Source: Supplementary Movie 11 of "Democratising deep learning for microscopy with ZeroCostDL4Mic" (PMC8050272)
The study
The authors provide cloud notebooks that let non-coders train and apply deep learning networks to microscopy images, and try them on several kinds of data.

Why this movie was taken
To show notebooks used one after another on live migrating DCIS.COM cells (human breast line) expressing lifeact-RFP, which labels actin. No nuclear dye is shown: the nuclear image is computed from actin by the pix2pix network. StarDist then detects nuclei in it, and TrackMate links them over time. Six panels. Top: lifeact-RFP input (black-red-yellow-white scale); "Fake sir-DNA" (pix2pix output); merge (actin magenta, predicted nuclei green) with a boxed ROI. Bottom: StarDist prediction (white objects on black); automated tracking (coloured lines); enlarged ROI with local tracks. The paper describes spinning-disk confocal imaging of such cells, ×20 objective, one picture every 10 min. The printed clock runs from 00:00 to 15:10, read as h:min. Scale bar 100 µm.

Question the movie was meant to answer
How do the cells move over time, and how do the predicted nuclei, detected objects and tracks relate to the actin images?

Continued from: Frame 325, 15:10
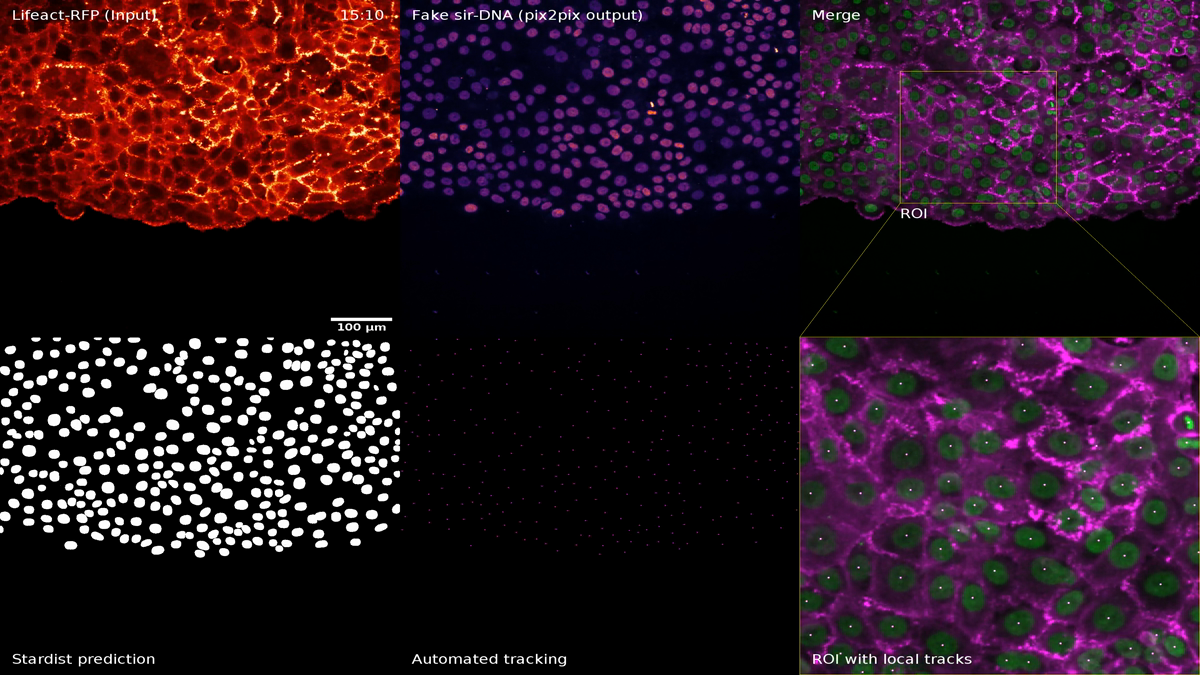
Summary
DCIS.COM cells migrate as a cohesive epithelial sheet. Actin-rich border cells spread onto free substrate, probably by lamellipodia, and followers move with them, most likely coupled through junctions. Between 00:00 and 15:10 the main front advances about 137 µm (roughly 9 µm/h) and the broader lobe about 97 µm, without any cell clearly breaking away. Nuclear density behind the edge stays about constant, so the sheet does not advance simply by thinning. The ROI notch closes by 04:00; the concave cleft beside the lobe hardly moves until 04:00, then speeds up and is nearly filled by 12:00. Ordered movement shifts between regions: the denser side (00:00-06:00), middle rows moving obliquely (06:00-08:00) and then straight to the edge (08:00-10:00), and many rows of broader cells (10:00-14:00). Division is most frequent at the start, with about fifteen condensed predicted nuclei at 00:00 and one or two by 01:40, and recurs throughout. A very large actin-bordered, contact-free area, probably a multinucleate giant cell, persists deep on the denser side from 00:00 to 15:10.

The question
The movie answers partly. Cell movement is clear: the edge advances throughout, and linked StarDist objects show coordinated, mostly edge-directed regions beside nearly static ones. Each drawn track shows only about the next 100 minutes, so a frame's tracks describe coming movement, and their shrinkage after about 13:40 is not arrest. Most interphase cells outlined by lifeact carry one predicted nucleus, one StarDist object and one track. Agreement weakens in mitosis, where nuclei become bars or pairs that StarDist fragments or drops (03:50-04:10, 07:30-08:20, 10:20-11:10), and over two very large cells, where the biggest StarDist gaps recur (02:00, 06:50-08:00, 12:00). Without a DNA stain, nuclear accuracy cannot be judged.

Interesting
1. The deep actin-bordered area is about 100 µm across and holds about five or six clustered predicted nuclei without contacts between them at 10:00. A multinucleate giant cell is my leading reading, with moderate confidence; a low dome is the main alternative. Such cells occur in tumour cell lines (PMC5923373). Z-stacks with a membrane marker, E-cadherin and a real DNA dye would decide, and earlier imaging would show whether it arose by fusion or failed cytokinesis.

2. Lifeact signal among the broader cells roughly doubles over the movie on the display scale, rises little on the denser side, and does so at steady nuclear density. The rise begins before these cells move in parallel and continues afterward, so reinforcement under pulling is possible but not singled out by timing; focus or reporter level could contribute. Traction or tension measurements, plus myosin or α-catenin perturbation, would test it.

3. Two border cells round up, divide and respread (07:20-09:00) while the border stays intact, one of them on the flank of the cleft as its floor starts to speed up. Neighbours may keep hold of them through junctions, and daughters may help fill the gap. I am confident of the divisions but unsure of their effect on migration. A real DNA dye with E-cadherin imaging, and cell-cycle blockade, would test this.

